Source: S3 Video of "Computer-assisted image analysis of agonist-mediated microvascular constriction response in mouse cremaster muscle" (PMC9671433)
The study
The authors film blood vessels in the exposed cremaster muscle of living, anaesthetised male C57BL/6 mice, on standard or high-fat diet, and develop software to measure arteriole diameter and blood flow velocity, before and after histamine.

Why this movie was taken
It shows the vessel border highlighted by the software. It is probably the basal condition, without histamine, since the next movie is labelled as after histamine; the caption does not say so, and the diet is not given. It is a single greyscale, transmitted-light view (50x objective, 335-610 nm filter), with no fluorescent marker. The white lines are drawn by the software. The method picks an interval of 50 frames with little tissue movement, computes how much each pixel's grey value varies over it, then thresholds and filters the result. Recording was at 2000 frames/s, 0.34 µm per pixel (field about 218 µm wide). No clock is printed, and it is not stated whether the 200 frames of the file are consecutive.

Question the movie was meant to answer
Where do the software-drawn borders lie relative to the vessels and the moving blood in living muscle?

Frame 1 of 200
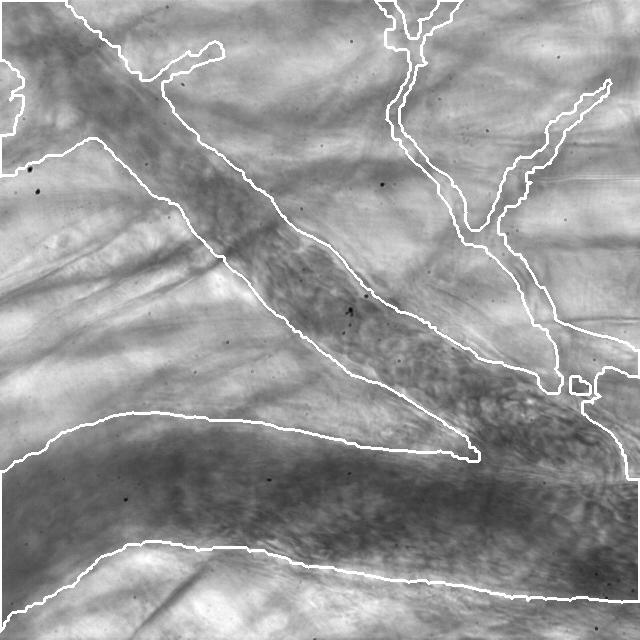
The cremaster is a thin sheet of striated muscle supplied by arterioles, capillaries and venules. In such beds, smooth muscle sets arteriolar diameter and so controls flow into capillaries, where red cells pass nearly in single file before collecting in venules. Haemoglobin absorbs strongly in this wavelength band, so packed red cells darken the vessels against the paler muscle and connective tissue. The experiment asks whether the movement of these cells can define the vessel lumen, giving diameter and flow measurements later used to test histamine, which can alter vascular tone and permeability.

Here two blood-filled vessels, roughly 43 and 26 µm wide, meet at an acute junction, while branches only about 5 µm across, probably capillaries, run beside it. Mottled, streaked texture shows densely packed red cells in the larger vessels. One frame cannot give flow direction, but paired refractile lines a few micrometres thick flank the narrower vessel just outside its blood column. They look like a vessel wall, which makes a dividing arteriole somewhat more likely than converging venules.

The vessels are open and probably perfused, since the borders enclose areas whose grey values varied over 50 frames. They largely follow the blood columns. The broad outlined patch at the narrower vessel's far end is paler, perhaps because it holds a side branch curving round a small island of tissue, and the outlines break up near the junction, where the small branches are out of focus.

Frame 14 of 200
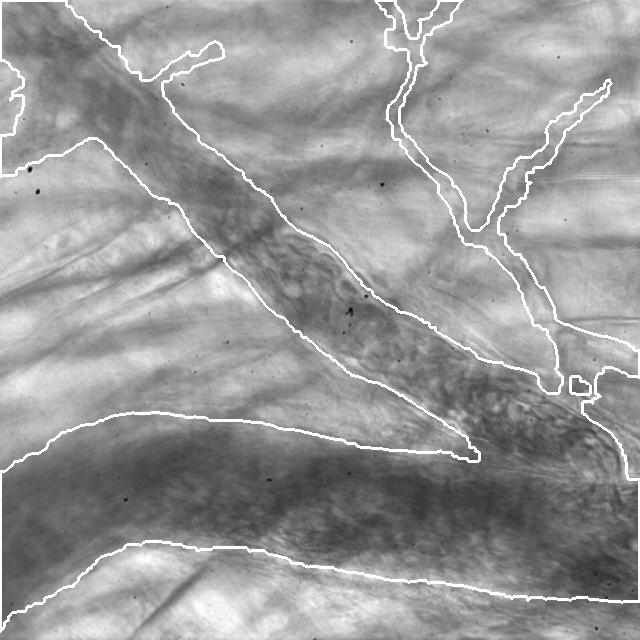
Blood enters from the shared lumen and divides: red cells run on along the wider vessel and also turn sharply round the bend into the narrower one. The mottling moves steadily from each frame to the next while the muscle fibres stay in place, so cells can be followed and the frames are evenly spaced, probably consecutive. At 2000 frames/s the cells travel about 3 mm/s in the middle of the wider vessel and nearly 2 mm/s in the narrower one. Flow that divides into smaller vessels identifies an arteriole giving off a branch. In another study of mouse cremaster, a 50 µm arteriole carried blood at 2.35 mm/s (PMC4059650), so these speeds are plausible.

Curved streaks appear more distinctly along the outer side of the bend and reach into the shared lumen, where the entering cells turn most sharply. They probably reflect red cells aligned and deformed by shear.

Only 6.5 ms passed, too short for smooth muscle to change diameter appreciably. The unmoving border is therefore uninformative about tone, but the moving texture lies largely within it, supporting red-cell movement as a marker of perfused lumen. The capillary-sized branches are perfused too: darker and paler segments move along them, away from the junction, at roughly 0.5-1 mm/s.

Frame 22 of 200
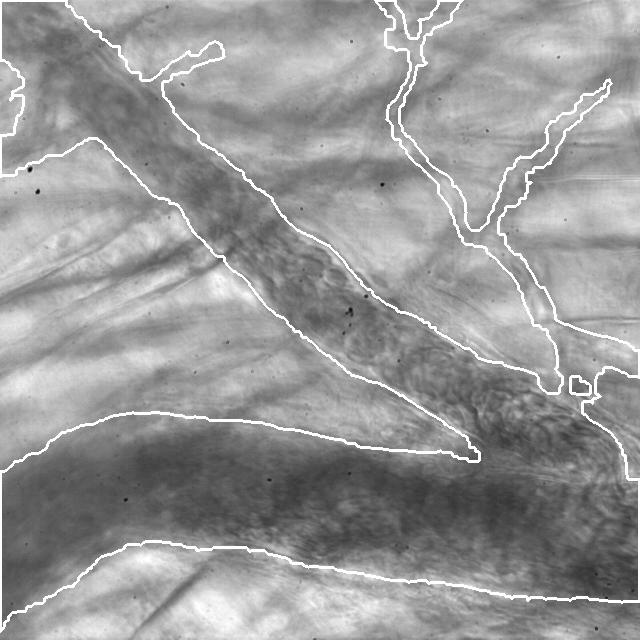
Blood keeps dividing at the junction, and the two daughter streams stay separate because something fixed lies between them. Red cells move away from the shared lumen on both sides of a thin, pale, streaked band, while the band's root at the junction's apex stays in place and varies little. Blood reaches the apex last, so this cannot be a cell-poor layer left where two streams have merged. It is more probably vessel wall or tissue of the flow divider seen between or over the two lumens, which would put the true division nearer the band's far end.

The coarse, curved texture in the narrower vessel is carried on along it at about 2 mm/s, as laminar flow round a bend would do.

In the capillary-sized branch, paler gaps pass between darker, cell-rich segments at about 1 mm/s, moving from the junction side toward the fork farther along. The arteriole therefore probably feeds this branch, although its origin is hidden. Diameters do not visibly change, as expected over 4 ms.

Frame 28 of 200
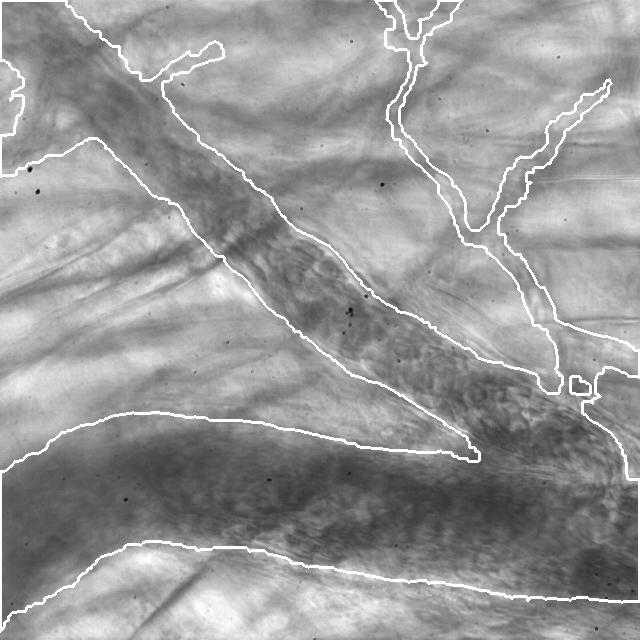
Red cells keep moving along the narrower vessel away from the bend, and its cell packing is probably uneven. Rounded outlines about 6 µm across, the size of a mouse red cell, appear farther along the vessel and again near the junction. Some cells there probably lie face-on, so shear does not seem to align them all.

A dark stripe across this vessel becomes clearer but stays in line with a muscle fibre beside it, while the cell pattern slides past it. It is probably that fibre crossing over or under the vessel and showing through blood of lower optical density, not a constriction, since the width is unchanged.

The pale band's root persists at the junction's apex between two moving textures, which again fits a fixed wall or tissue edge at the flow divider.

In the capillary-sized branch, a pale site shows repeatedly because gaps between cells keep passing it, not because a cell is stalled there.

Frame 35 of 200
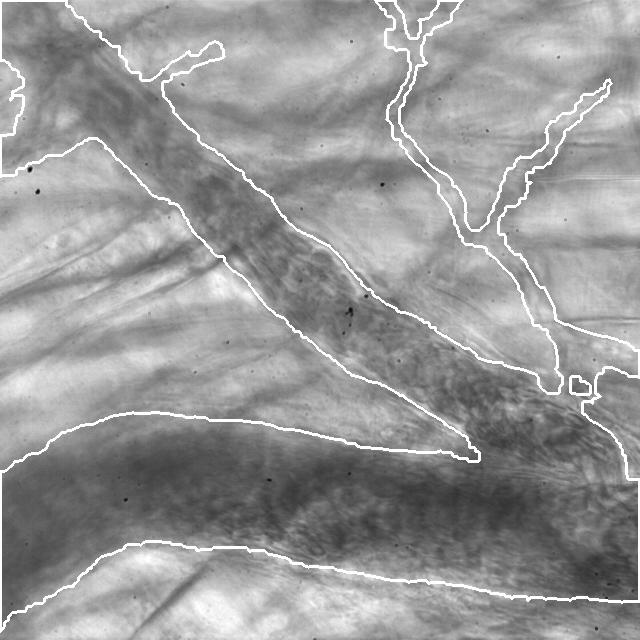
Red cells keep passing through the narrower vessel, where the mix of cells in the light path changes faster than the vessel itself. The dark stripe that lay across it fades in the middle of the lumen, while the muscle fibre beside it and the vessel width stay the same. That fits a fixed fibre whose visibility depends on the blood passing over or under it, and argues against a local constriction. A darker, mottled blood segment now lies just downstream of the stripe, so denser cell packing is probably part of what hides it.

Near the junction, the rounded cell outlines keep nearly the same arrangement over the first 0.5 ms, as they should when each frame carries them only about 1 µm. They then give way to finer oblique texture as the cells move on, turn or deform in the bending stream. Pale features travel with them, away from the shared lumen and into the narrower vessel, as in a dividing arteriole. In the capillary-sized branches, darker and paler segments also keep moving away from the junction, more slowly than in the arteriole.

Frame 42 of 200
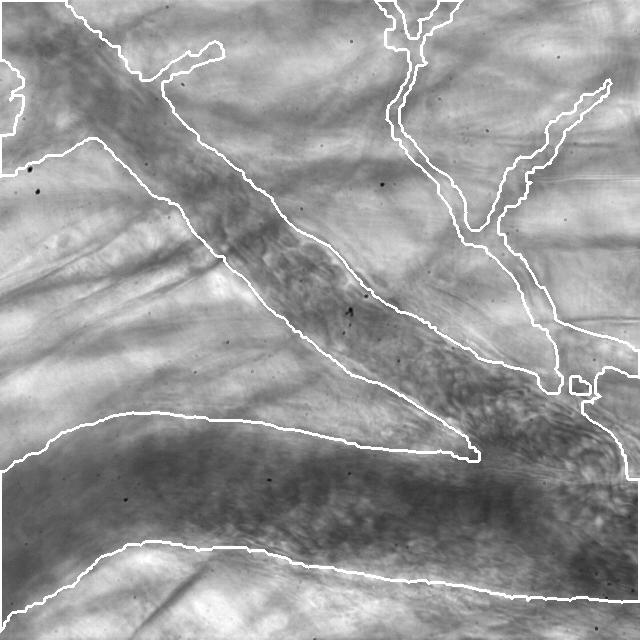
Blood keeps passing through the bend into the narrower vessel, and red cells are probably turning and deforming as they leave the shared lumen. By the end, nested arcs a few micrometres apart have appeared on the outer side of the bend, where the texture was coarse and irregular before. They look like a swirl, but at this vessel size viscosity overwhelms inertia, so an eddy is unlikely. Curved files of cells, or diffraction around cells out of focus, are more probable, because the texture there is carried along the bend and not round in a circle.

The dark stripe across the narrower vessel has returned at the same place, beside the same muscle fibre and with no narrowing. This supports a fixed fibre showing through blood of varying density, since a constriction could not come and go within about 7 ms.

Pale features near the junction change shape as they go, but they move on into the narrower vessel by about 1 µm per frame, so the blood is still dividing here.

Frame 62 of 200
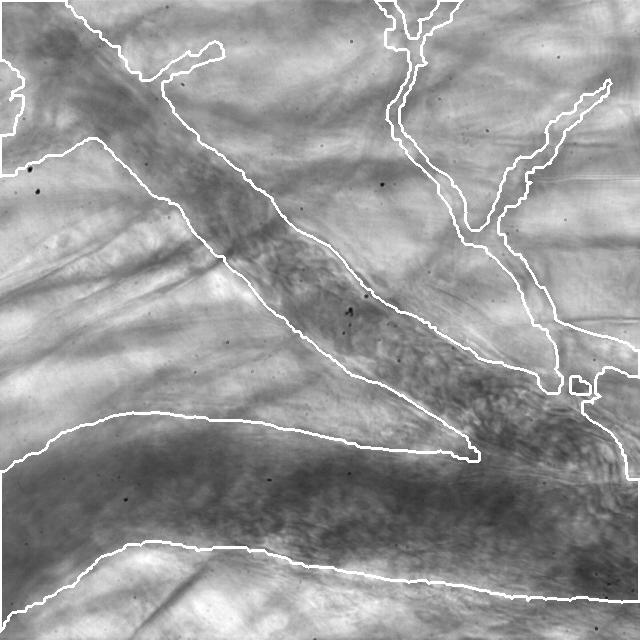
Red cells keep streaming round the bend into the narrower vessel, and the swirl-like arrangement there was short-lived. The nested arcs have opened into curved streaks that run along the outer wall, while coarse, cell-sized mottling has moved on and been replaced on the inner side. A changing arrangement that travels along the wall at about 2-3 mm/s fits files of turning, deforming cells better than a standing eddy, although diffraction could still shape the individual lines.

The pale, finely lined band from the junction's apex holds its position as the cell pattern on both sides is replaced. A fixed wall or tissue edge explains this more simply than a cell-poor layer, which would have to be renewed constantly.

The wider vessel's lower half loses some of its coarse pale patches and looks more uniformly mottled, because a different mix of cells has been carried in from the shared lumen. In the capillary-sized branches, cell-rich and cell-poor segments keep moving away from the junction. Neither large vessel visibly changes width, as expected over about 10 ms.

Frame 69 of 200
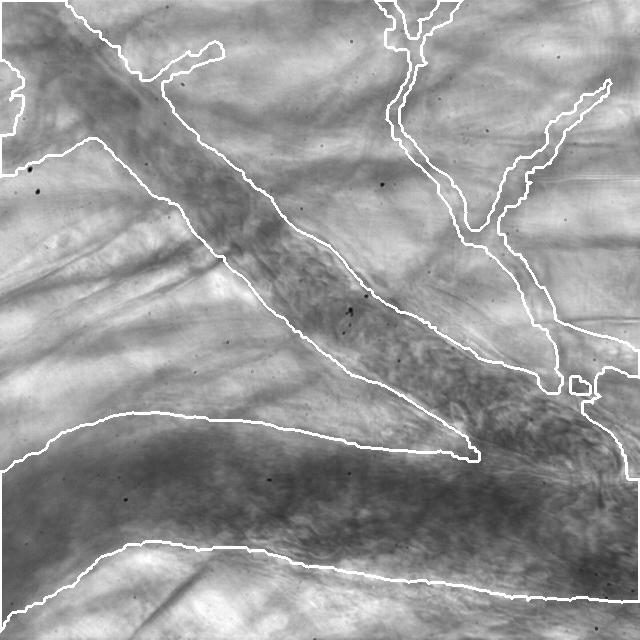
Blood runs fastest through the middle of the narrower vessel and more slowly along its inner wall, as in laminar flow. Beside the tissue at the junction's apex, an oval outline about 5-7 µm long, the size of a mouse red cell, emerges against the inner wall and is carried downstream at about 1.5 mm/s, while cells in mid-stream pass at about 2 mm/s. It keeps its shape for several frames because it moves less than 1 µm in each. A red cell near the wall fits best; a wall nucleus would stay put, and an adhering leukocyte would not travel this fast.

Along the outer bend, the curved streaks are reshaped again, with short dark ones reaching past the end of the fixed pale band into the shared lumen, where blood enters the bend. This marks the mouth of the branch. The dark stripe fades again in mid-vessel without narrowing, as expected for a fixed fibre.

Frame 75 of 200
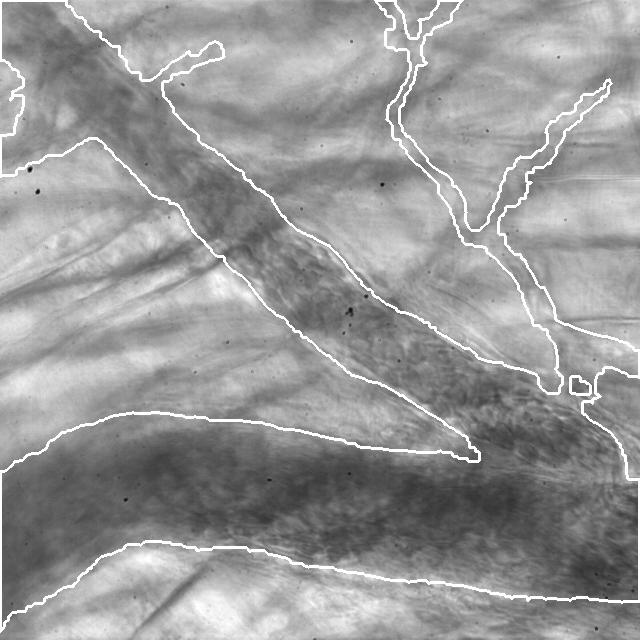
Red cells keep rounding the bend, and the oval cell beside the junction's apex is carried on downstream along the inner wall. Its outline fades over about 3 ms, probably as it tilts, leaves focus or is crossed by other cells, and new texture takes its place. Flow near this wall is slower than in mid-stream but does not stall.

Along the outer bend, the curved streaks first sharpen into hooks reaching past the pale band into the shared lumen, then give way to shorter, finer lines. This brief reshaping fits successive groups of cells turning and deforming as they leave the parent stream, while the band itself stays fixed.

In the narrower vessel, the dark stripe shows again beside the same fibre. Next to it, on the side toward the junction, paler coarse mottling borders a darker patch, so cell packing probably remains uneven. These patches travel away from the junction, as in an arteriolar branch.

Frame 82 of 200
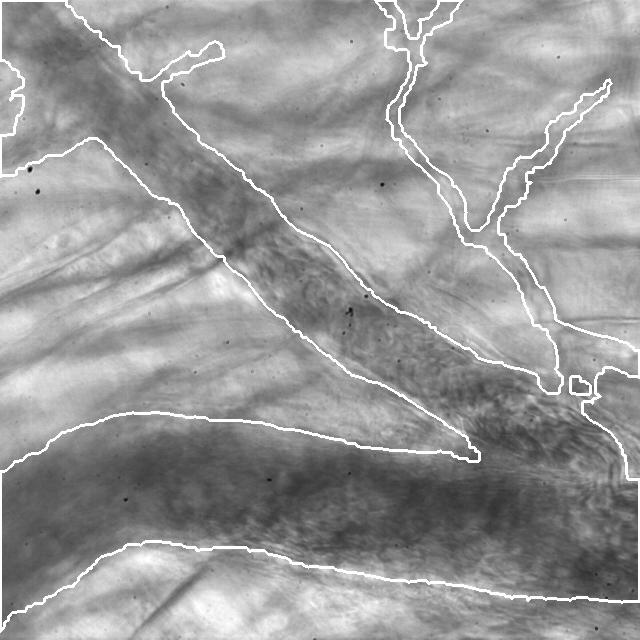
Red cells keep turning from the shared lumen through the bend, and those against the outer wall again fall into nested curved files. Loose, short lines there lengthen into arcs that follow the wall and turn steeply into the shared lumen, past the end of the fixed pale band. Because a similar arrangement formed here earlier and dispersed, the bend's shape probably guides successive groups of cells into it. The arcs also show how sharply blood must turn, nearly reversing its course, to enter this branch.

Near the apex, short fine lines fan out from the inner wall where the oval outline faded. They may be red cells tilted edge-on in the slower flow along the wall, or diffraction around cells out of focus.

In the wider vessel, broad dark bands across the stream give way to smoother texture with fine lengthwise streaks, as cells of different packing or alignment are carried through at about 3 mm/s. Vessel widths hold steady.

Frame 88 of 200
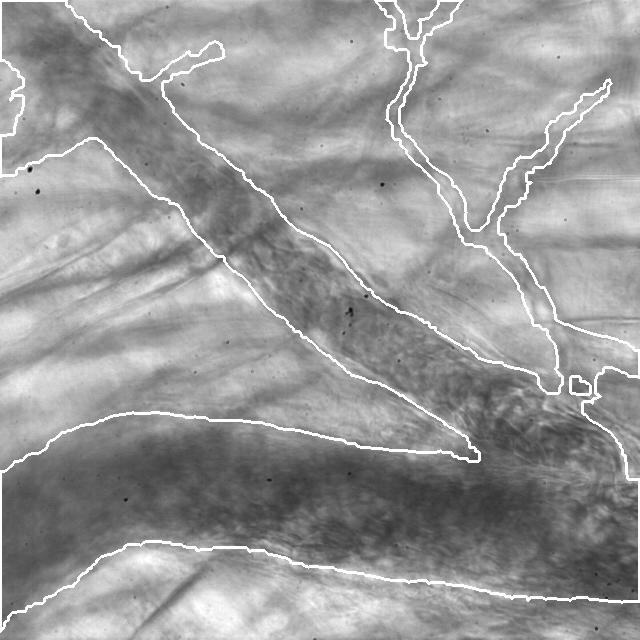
Red cells keep turning through the bend into the narrower vessel, and the curved files along its outer wall are reworked as they pass. The long arcs reaching into the shared lumen shorten and crowd near the wall, while pale, coarse mottling spreads beside them and in the centre of the junction. Such a change within about 3 ms fits passing cells adopting and losing a shared orientation, but a few lines close to the wall keep their place, so the curved wall itself probably contributes.

In the capillary-sized branch, the pale spot becomes distinct again at its earlier site. Gaps between cells pass this point repeatedly, moving at about 1 mm/s away from the junction, so the branch is perfused.

Downstream of the fixed stripe, a rounded pale patch with darker edges appears in the narrower vessel and moves on with the blood, probably a region of looser cell packing. Vessel widths hold.

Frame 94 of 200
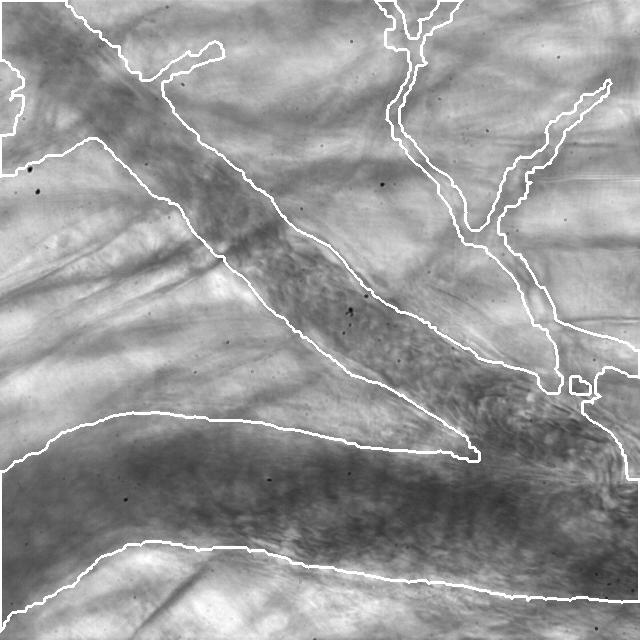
Red cells keep turning through the bend, and curved files lengthen again where its outer wall meets the shared lumen. Short arcs steepen there beside the end of the pale apex band, while the coarse pale mottling at the centre of the junction breaks into finer, darker texture. The repeated shape supports the bend guiding passing cells into similar paths.

One pale, curved cluster in the junction can be followed as it fades: it moves about 5 µm in 3 ms, away from the shared lumen and into the narrower vessel. Neighbouring cells move the same way at a similar speed, close to 2 mm/s, so this is transport by the blood, not an illusion of changing overlap. It is what a dividing arteriole should show.

In the narrower vessel, the rounded pale patch has been carried on and the fixed fibre's stripe darkens again, as blood of different packing passes. Vessel widths hold.

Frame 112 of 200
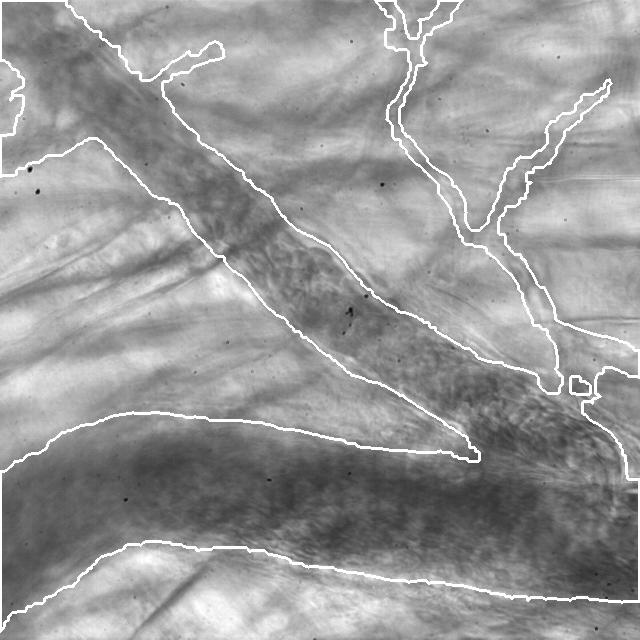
Red cells keep turning through the bend, and their curved files along its outer wall look like a lasting, constantly reworked pattern. The short arcs lengthen past the end of the pale apex band into the shared lumen, draw in against the wall, and persist in changing form for most of about 9 ms until they break into finer lines. Steady renewal by cells following one curved path would explain this, and a curved vessel wall out of focus probably helps keep the lines in place.

At the centre of the junction, whorled texture breaks into fine, cell-sized mottling as the cells there are carried into the narrower vessel and others follow. In the wider vessel, a dark patch near the far wall stays put as the mottling around it moves past, so it is probably fixed tissue in the light path. Blood continues to leave the shared lumen along both vessels, as in a dividing arteriole.

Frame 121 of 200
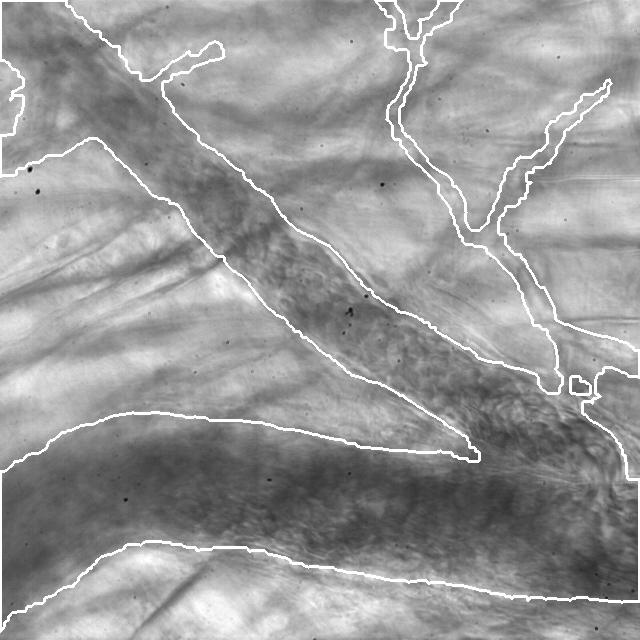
Red cells keep turning through the bend, and the orderly arcs that crossed into the shared lumen give way there to a less aligned arrangement. Beyond the end of the pale apex band, the long arcs retract toward the outer wall, pale rounded outlines about the size of a red cell appear, and steep dark streaks replace them. Cells here probably tilt and reorient as some leave the parent stream for the branch and others run on, so the curved pattern is less persistent past the band than along the wall.

In the centre of the junction, pale curved texture builds up again. It looks like a whorl, but it does not circle: it is carried into the narrower vessel at about 2 mm/s while changing shape, as bending files of cells would be.

In the narrower vessel, darker mottled blood now partly hides the fixed fibre's stripe, and the vessel does not narrow.

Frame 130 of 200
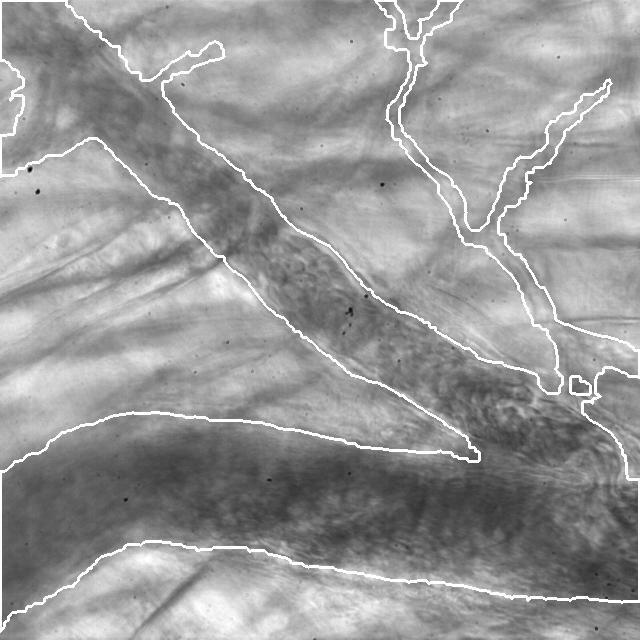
Red cells keep turning through the junction, and the whorl at its centre is passed on, not held. Its pale core moves into the narrower vessel at nearly 2 mm/s, and another pale crescent, curved by nested arcs, forms behind it near the outer wall and follows the same path. Sparse samples make this succession look like one standing swirl. A true eddy is absent from the measured motion, which runs one way along the bend. The stream may bend in depth here, so that cells are seen partly end-on, or be drawn toward the small branch that appears to leave nearby; both are guesses.

Where the outer bend meets the shared lumen, steep streaks give way to arcs along the wall. The far end of the pale apex band then spreads and curls toward the bend, with pale mottling beyond it. Moving blood is probably visible at that end, while the root stays fixed as the wall or tissue between the two lumens.

The narrower vessel's fixed stripe darkens again without narrowing.

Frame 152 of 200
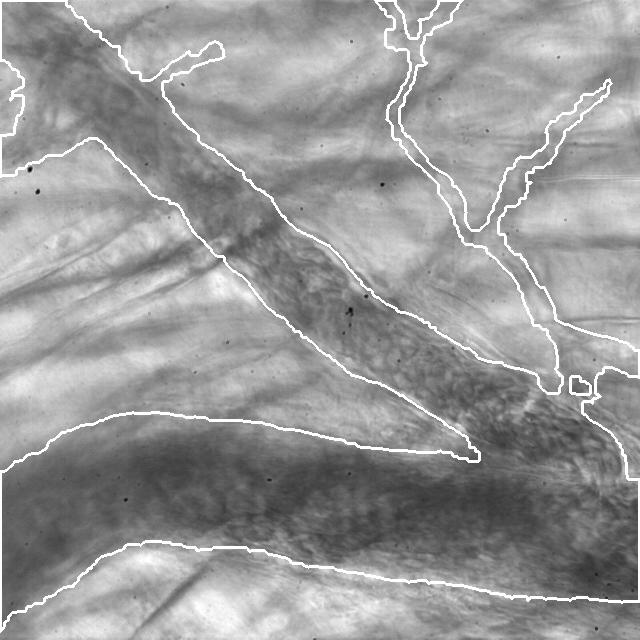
Red cells keep crossing the junction, and the whorl at its centre is carried away: its nested arcs loosen within about 5 ms, and coarse, then finer mottling replaces them. Its brightest pale features travel into the narrower vessel, away from the shared lumen. A new pale streak, probably a plasma gap or a cell seen edge-on, then appears near the outer wall beside the small branch's mouth, brightens and moves the same way at about 2 mm/s, in step with the cells around it. This is blood leaving a parent arteriole for its branch.

Pale features recur near that mouth, but they are not fluid entering from the small branch, because cells in the visible part of that branch move away from the arteriole. They more probably mark a cell-poor margin shed along the outer wall of the bend.

Along the outer bend, curved files keep being reworked. The wider vessel briefly shows crosswise dark bands, then finer mottling, as different groups of cells pass. Vessel widths hold.

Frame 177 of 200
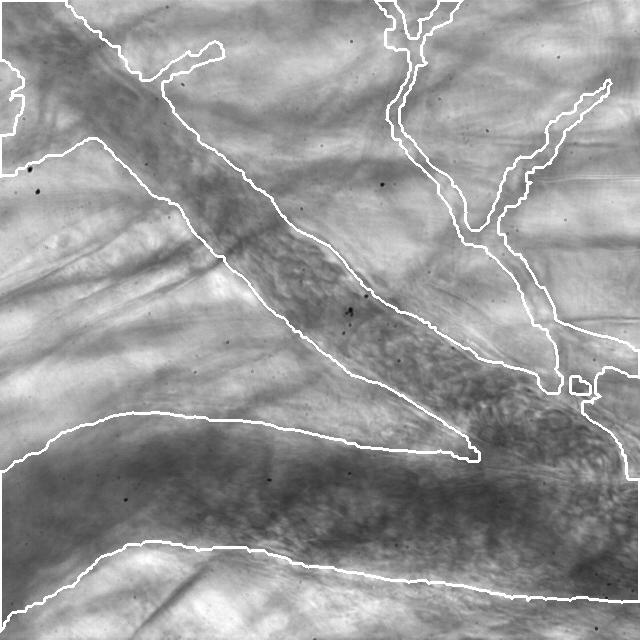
Blood runs from the shared lumen into the narrower vessel. The pale streak beside the small branch's mouth, likely a plasma gap or a cell seen edge-on, keeps travelling that way, about 7 µm in 4 ms, or nearly 2 mm/s, before it breaks up. Cells throughout both large vessels move away from the shared lumen too, fastest in mid-stream and slowing toward the walls, so this is ordered arteriolar flow into two daughters and not one chance alignment.

A fainter pale patch then forms near the same mouth and fades. Cells in the small branch still move away from the arteriole, so the patch is more probably a cell-poor part of the main stream than fluid entering there. By the end, cells in the junction's centre form short, fanned lines, probably tilted edge-on in the bend.

In the wider vessel, the dark patch near the far wall gains contrast without moving, still fitting fixed tissue seen through changing blood. Vessel widths hold.

